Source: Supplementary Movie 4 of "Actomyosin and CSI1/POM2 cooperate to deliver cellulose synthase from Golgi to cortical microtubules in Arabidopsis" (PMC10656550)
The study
The authors use live-cell imaging of Arabidopsis seedlings to ask how cellulose synthase, which makes cellulose at the plasma membrane, leaves the Golgi apparatus. They follow STELLO (STL) proteins, Golgi proteins that interact with cellulose synthase and are needed to assemble its complexes.

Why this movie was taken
It compares an STL protein with a marker of the trans-Golgi network (TGN), a compartment through which cargo can pass on its way to the cell surface. GFP-STL2 is green; the paper describes its ring-shaped signals as Golgi. The TGN marker SYP61 tagged with CFP is magenta. The cell is probably an epidermal cell in the non-growing basal part of a 4-day-old dark-grown hypocotyl (the paper's default), with no treatment stated. Single merged panel, 13 frames, clock 0 to 60 s, so about 5 s apart. Scale bar 2 µm. The yellow arrow and arrowhead were added by the authors; in related figures arrows mark a Golgi body.

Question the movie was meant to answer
Where is the TGN marker relative to GFP-STL2, and does this change over time?

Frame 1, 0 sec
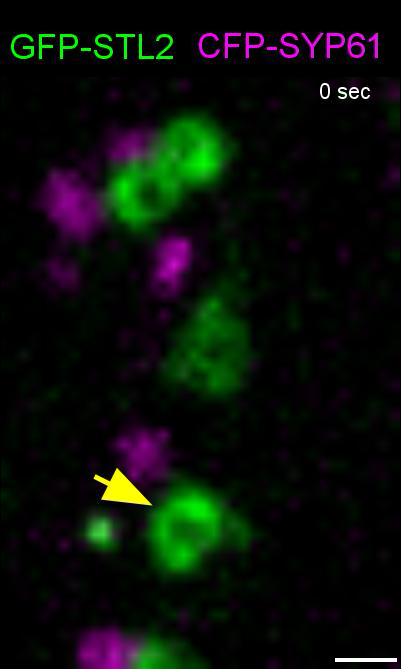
Golgi stacks in this cell hold GFP-STL2, a resident protein that binds cellulose synthase and is needed to assemble its complexes. From work elsewhere, plant Golgi are scattered, mobile stacks of cisternae, and cargo leaves from the trans face. The TGN, marked here by the SNARE SYP61, forms near that face, but it can detach and move independently, so it is partly a separate organelle. The movie tests whether STL2-bearing Golgi and TGN keep a fixed spatial relationship, which bears on the route cellulose synthase could take out.

At the start, the two compartments are largely distinct. Several Golgi show STL2 as rings with a dim centre, probably stacks seen face-on with the protein concentrated toward the cisternal rims; a dimmer, less defined one may be tilted or out of focus. SYP61 bodies lie beside Golgi rather than filling the rings. One nearly touches the edge of the arrowed Golgi, others border the paired rings, and a few sit apart, possibly free TGN. Beside the arrowed Golgi, a much smaller punctum carries STL2 and looks pale, suggesting some SYP61 signal too, though CFP–GFP bleed-through could contribute. It might be a small carrier or a Golgi fragment; one frame cannot show its origin, or which neighbours are physically attached.

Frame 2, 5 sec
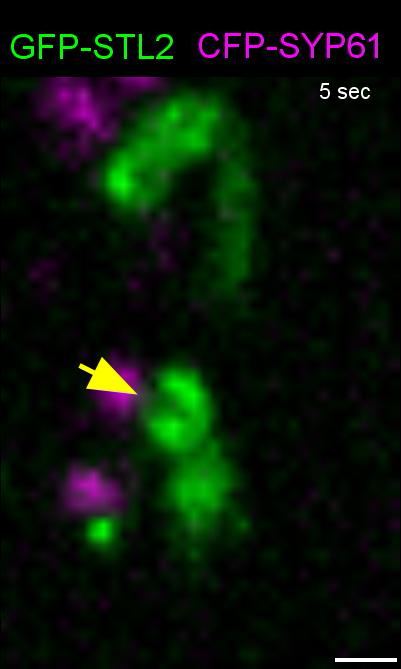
Golgi stacks are being carried along the cell, and the TGN is not keeping a fixed position beside them. The arrowed Golgi has moved nearly 4 µm in 5 s, about 0.8 µm/s, a speed typical of the myosin-driven, actin-based Golgi transport known in plant cells. A SYP61 body now lies on its flank, where at the start one sat off its end. If this is the same TGN, it has swung around the stack; a different TGN could also have arrived, since 5 s gaps leave identity uncertain. SYP61 still stays outside the ring, whose STL2 is weaker on the TGN-facing side.

Other Golgi now look elongated, probably tilting or stretched as they move, and another has come up behind the arrowed one.

The small STL2 punctum stayed put, so it is not travelling with that Golgi. It has lost its pale overlap while remaining bright, which argues against simple bleed-through. A SYP61 body now sits beside it, possibly just passing.

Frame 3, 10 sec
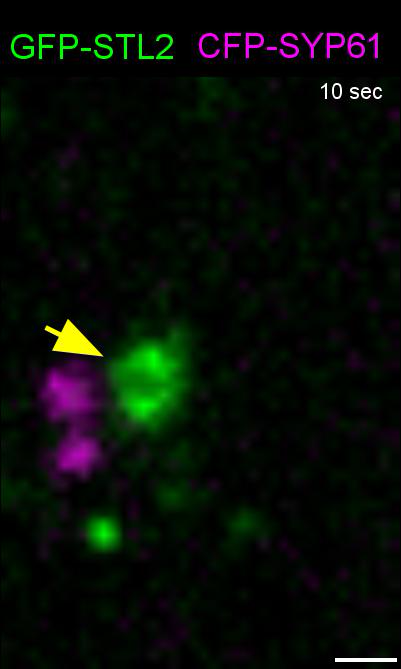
The arrowed Golgi has slowed sharply, moving about 1.3 µm in 5 s, roughly a third of its earlier speed. Such stop-and-go motion is well known for plant Golgi, and a weakened pull from myosin or a transient tether, for example to the ER, could explain it. The other Golgi have left the field or focal plane, so transport continues around it.

A SYP61 body remains on the same flank, now with a narrow dark gap between it and the STL2 ring. If it is the TGN seen there before, the two have travelled loosely together without sharing markers. A second SYP61 body, probably the one that was beside the small STL2 punctum, has moved up almost against the first; contact or clustering is possible, but fusion is not shown.

The punctum is again stationary and now stands alone, supporting the idea that its SYP61 neighbour was only passing. It keeps its STL2 without a stable TGN partner, and may be anchored near the cortex.

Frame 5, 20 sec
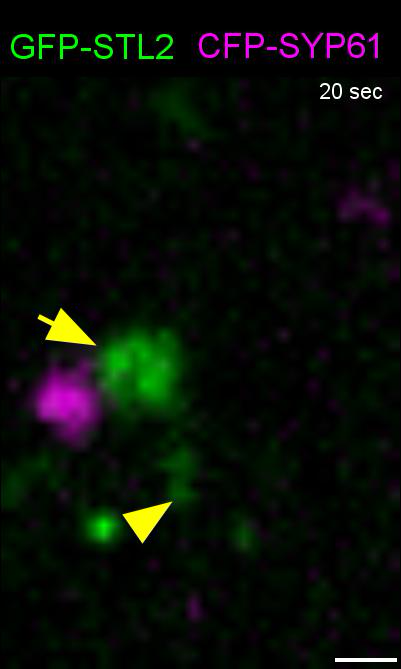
The arrowed Golgi has nearly stopped and now appears to send out a thin tubule carrying STL2. At 15 s the tubule reaches about 2.5 µm from the side of the stack away from the TGN. By 20 s its far end has stayed put, but the stretch next to the ring has dropped to background; thinning, a tilt out of focus or a break could each do this. A faint STL2 patch already lay near that far end at 10 s, so the tubule may have been drawn from, or joined to, a held point. Cortical microtubules are a good candidate, since they are known to associate with small cellulose synthase compartments (PMC8745698), and tubule tips carry tubulin signal in this study's companion movie with labelled microtubules; ER or actin remain possible, as none is labelled here.

The tubule has no clear SYP61, so STL2 membrane can extend from this Golgi without visible TGN involvement. Whether it carries cellulose synthase is not shown.

Meanwhile the two SYP61 bodies have become one larger, brighter body touching the Golgi flank, either fused or tightly clustered; the markers still barely overlap. The small STL2 punctum remains fixed.

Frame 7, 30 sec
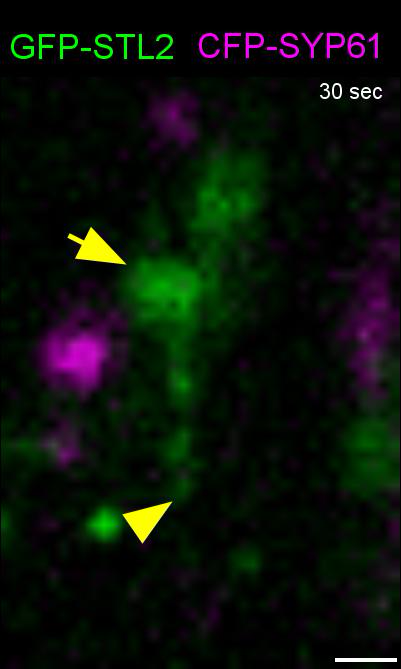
The arrowed Golgi moves off again while the far end of its STL2 tubule stays fixed, so the distance from stack centre to tip grows from about 4.5 µm at 20 s to 5.6 µm at 25 s and 6.8 µm at 30 s. The tubule can be followed to the stack again at 25 s, so the gap at 20 s was probably thinning or lost focus. A stationary tip and a receding stack fit membrane being pulled from an anchor, probably on a cortical microtubule, though ER or actin could also hold it, as myosin drives the Golgi away. By 30 s the tubule is beaded with a faint stretch still above background, perhaps thinning under tension, but a break is not shown.

SYP61 overlapped the middle of the tubule at 25 s and was gone by 30 s, so a TGN body may have touched it or passed by. Another bordered the small STL2 punctum at 25 s without mixing markers and had left its side by 30 s. The large SYP61 body follows the Golgi but moves only about half as far, opening a gap beside the stack. The tubule, not this TGN, stays with the Golgi. Another diffuse STL2-bearing Golgi has arrived alongside.

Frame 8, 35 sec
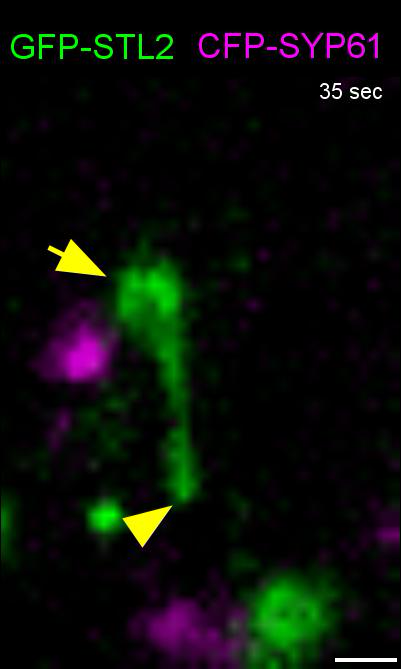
The arrowed Golgi has nearly stopped again, shifting only about 0.6 µm, and its STL2 tubule holds its length at about 6.7 µm from stack centre to the stationary tip. The tubule is now continuous and brighter, so the beading at 30 s was not a lasting break; it may have been partly loss of focus, since the stack is also sharper. The ring has become a horseshoe whose tubule side tapers into the tubule, which suggests membrane drawn from a cisternal rim. The thicker far end could be membrane collecting at the anchor, probably as tension eases.

SYP61 is absent along the tubule and at its tip, so the earlier overlap was transient. The large SYP61 body has hardly moved; the Golgi has drifted back toward it, nearly closing the gap without mixing markers.

Another Golgi has arrived beyond the tubule tip with SYP61 along one side and slight overlap at the border, so side-by-side pairing is not peculiar to the arrowed stack. The small STL2 punctum is not rigidly fixed: it has crept about 0.5 µm since 15 s, in the direction the arrowed Golgi travels. A fainter STL2 spot beyond the tubule tip had shifted the opposite way by 30 s, so this is not drift of the whole cell.

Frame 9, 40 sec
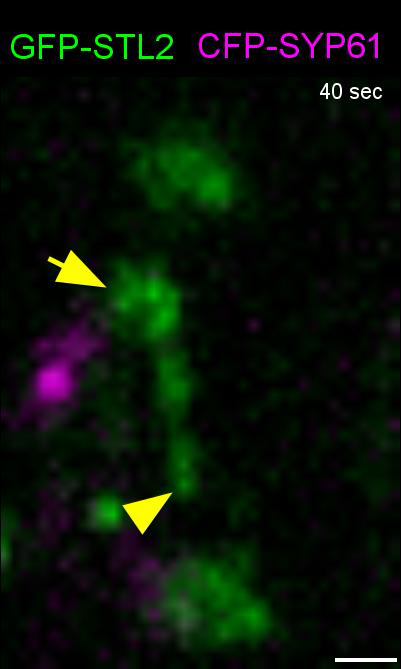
The arrowed Golgi stays parked with its STL2 tubule out, while its TGN neighbour pulls away. The stack and tubule tip barely move, so the tubule keeps nearly the same reach, but its STL2 is again beaded, with faint stretches near the stack and midway along. The beads might be membrane bunching as tension falls or early constriction; STL2 is dimmer in the stack too, so part of this is probably focus, and scission is not shown.

The bright SYP61 core has moved about 1.3 µm away from the stack, leaving a fainter extension reaching back toward its rim, where overlap is slight. The TGN may be stretching from a residual contact, or the two clustered bodies may be separating, which would weaken the fusion reading. SYP61 is still absent from the tubule.

Another STL2-bearing Golgi arrives without visible SYP61. The one beyond the tip, if the same, has shifted about 2.3 µm and overlaps its SYP61 neighbour more, so pairing varies between stacks.

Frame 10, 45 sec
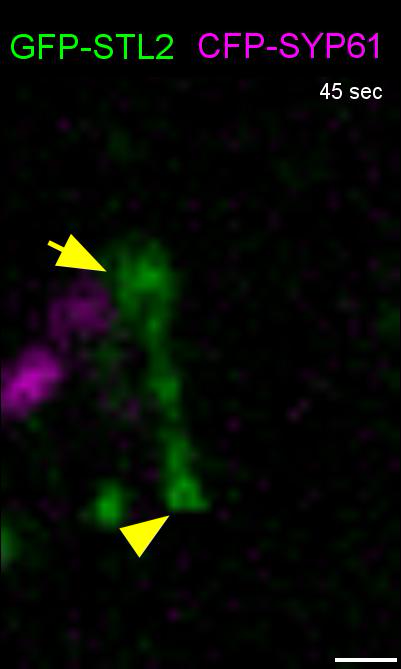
The arrowed Golgi pulls away again with its STL2 tubule still attached, stretching it from about 6.5 to 7.5 µm between stack centre and tip. The stack moves nearly 1 µm and the tip about 0.5 µm the opposite way, so the far end is not wholly fixed; it may slide along its anchor or gain membrane there. The tubule is again continuous, so the faint stretches at 40 s were not scission, and the stack tapers into it. The tip has flared into a broad foot, perhaps membrane collecting or spreading on a cortical microtubule, ER or actin.

The SYP61 membrane has separated into two bodies: a dim one moves with the Golgi, against its flank, while the bright one moves off. This favours two clustered TGN bodies over the fusion raised at 20 s, though fission remains possible. SYP61 remains essentially absent from the tubule and tip.

The two neighbouring Golgi have left view. The small punctum goes on creeping, about 0.8 µm since 15 s, a slow pace unlike the Golgi runs.

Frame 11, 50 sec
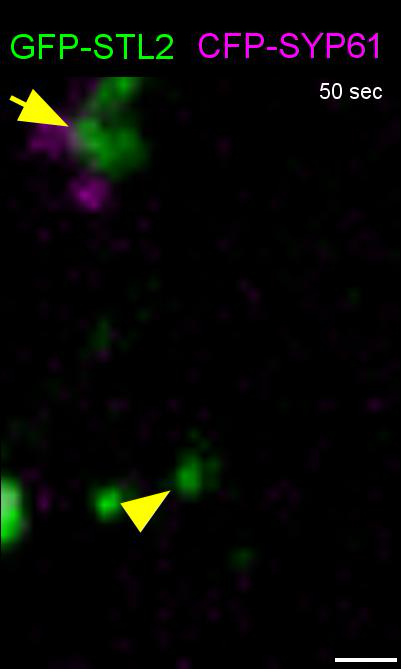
The arrowed Golgi has raced off again, and its STL2 tubule has apparently broken, leaving a small STL2 compartment behind. The stack moves about 4.7 µm in 5 s (0.9 µm/s), close to its first run and consistent with renewed myosin pull. No continuous tubule spans the roughly 11 µm now separating it from the remnant. Earlier apparent gaps closed again, so a strand too thin to detect remains possible, but scission under tension now fits best.

The remnant sits only about 0.6 µm from the old foot, displaced toward the departing stack. That is not recoil of a tip set free from tension, which would go the other way; it may have been dragged before the break, or the stump of tubule may have rounded up beside its anchor. Most of the tubule probably retracted into one or both ends; a faint STL2 spot between them could be a fragment. The remnant has no clear SYP61 and resembles the slowly creeping small punctum, which may have formed similarly.

Two SYP61 bodies border the relocated stack with slight edge overlap. The dim one may have travelled along; the other's identity is uncertain. At the field margin another STL2 body carries overlapping SYP61, so the markers are not equally separate everywhere, although motion between channels could add to it.

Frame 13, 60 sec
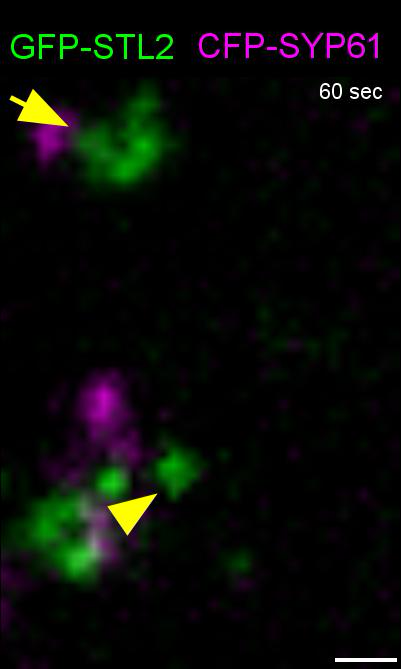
The small STL2 compartment left by the tubule has now stayed apart from its parent Golgi for 10 s, with no strand reappearing, which strengthens the scission reading. The arrowed stack has parked again, shifting less than 1 µm, and once more shows an open ring. The remnant has moved about 0.5 µm from its place at 50 s. The older small punctum has moved about 0.6 µm in the same time, continuing a one-way creep that totals about 1.6 µm over the movie. A slow, directed creep suggests a moving support rather than a rigid anchor; in this study's first movie STL2 follows the ends of shrinking microtubules, which could explain it, but no microtubule is labelled here. The faint spot between stack and remnant has gone, so whether it was a fragment stays open.

Only one SYP61 body remains on the arrowed stack's flank, outside the ring; the second has left or lost focus. By 60 s another ring-shaped Golgi has arrived beside the older punctum, with SYP61 strongly overlapping one edge, and a separate, trailing SYP61 body borders that punctum. That Golgi has just come in, so motion between channels may exaggerate the overlap. The remnant still has no clear SYP61, even with TGN within about 1 µm.

Overall, SYP61 stays peripheral and changeable at the arrowed stack, while STL2 membrane left the Golgi without it. Cellulose synthase was not imaged here, so its presence in this remnant is a guess.

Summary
Plant Golgi stacks are known to ride actin by myosin in stop-and-go runs, with TGN bodies near their trans faces. Here the arrowed, STL2-bearing Golgi ran at about 0.8 µm/s (0-5 s), slowed by 10 s, and nearly stopped by 20 s. A thin STL2 tubule then linked the stack to a nearly stationary site (from 15 s). As the stack moved off (25-30 s), paused (35-40 s) and moved again (45 s), the tubule's reach from stack centre to tip grew from about 4.5 to 7.5 µm. By 50 s the Golgi had run about 4.7 µm further and no strand was visible. A small STL2 compartment stayed near the old tip until 60 s, so scission under tension is likely but not directly seen. SYP61 bodies gathered beside the stack (5-10 s), looked like one (15-35 s), then separated (40-45 s). Cellulose synthase and the cytoskeleton were not imaged, so cargo, anchor and motor are inferred.

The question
SYP61 lies beside the arrowed GFP-STL2 Golgi, usually against one flank outside the ring, with at most slight edge overlap (under a tenth of the nearby SYP61 area in every frame). Its position changes: a SYP61 body sits off the stack's end at 0 s, on its flank from 5 s, nearly touching it at 35 s, and as two bodies, one leaving, at 45 s. One borders it at 60 s. The tubule and its remnant lack clear SYP61, except for a passing overlap at 25 s. The movie answers clearly for this Golgi, since the separation persists when the stack is parked (35, 60 s) and so is not just motion between channels. It answers only partly in general: an STL2 body at the field margin (50 s) and a newly arrived Golgi (60 s) overlap SYP61 strongly, perhaps partly because they were moving. Few Golgi, uncertain TGN identities and 5 s gaps also limit it.

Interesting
1. The tubule tip barely moves while its Golgi travels, and a faint STL2 patch lay near that site at 10 s. This could mean an anchor from which a cisternal rim is drawn out. A cortical microtubule is the leading candidate: the study's companion movie with labelled microtubules shows tubulin signal at such a tip, and microtubules are known to interact with small cellulose synthase compartments (PMC8745698). Confidence is moderate for anchoring, low to moderate for its identity here. Test with microtubule, ER and actin markers, oryzalin, latrunculin B and myosin mutants.

2. The remnant resembles the small STL2 punctum, which mostly lacked SYP61 and crept one way by about 1.6 µm while a fainter spot shifted the opposite way. Such puncta may be a recurring compartment born from Golgi tubules, moved by changing microtubule ends. A companion movie shows tagged cellulose synthase in a similar tubule and remnant, so this one may carry it too. Confidence is moderate for this remnant's origin, low for the punctum's origin and for what moves it. Test with faster 3D imaging, photoconvertible STL2, and co-imaged cellulose synthase and microtubules, looking for delivery to the plasma membrane.

3. SYP61 bodies cluster, then part, one staying with the Golgi while another leaves. TGN elsewhere is known to detach from and rejoin Golgi (PMC9096111), so bodies may exchange between stacks or become free. Confidence is moderate for separation, low for fusion or fission. Test by photoconverting single TGN bodies.

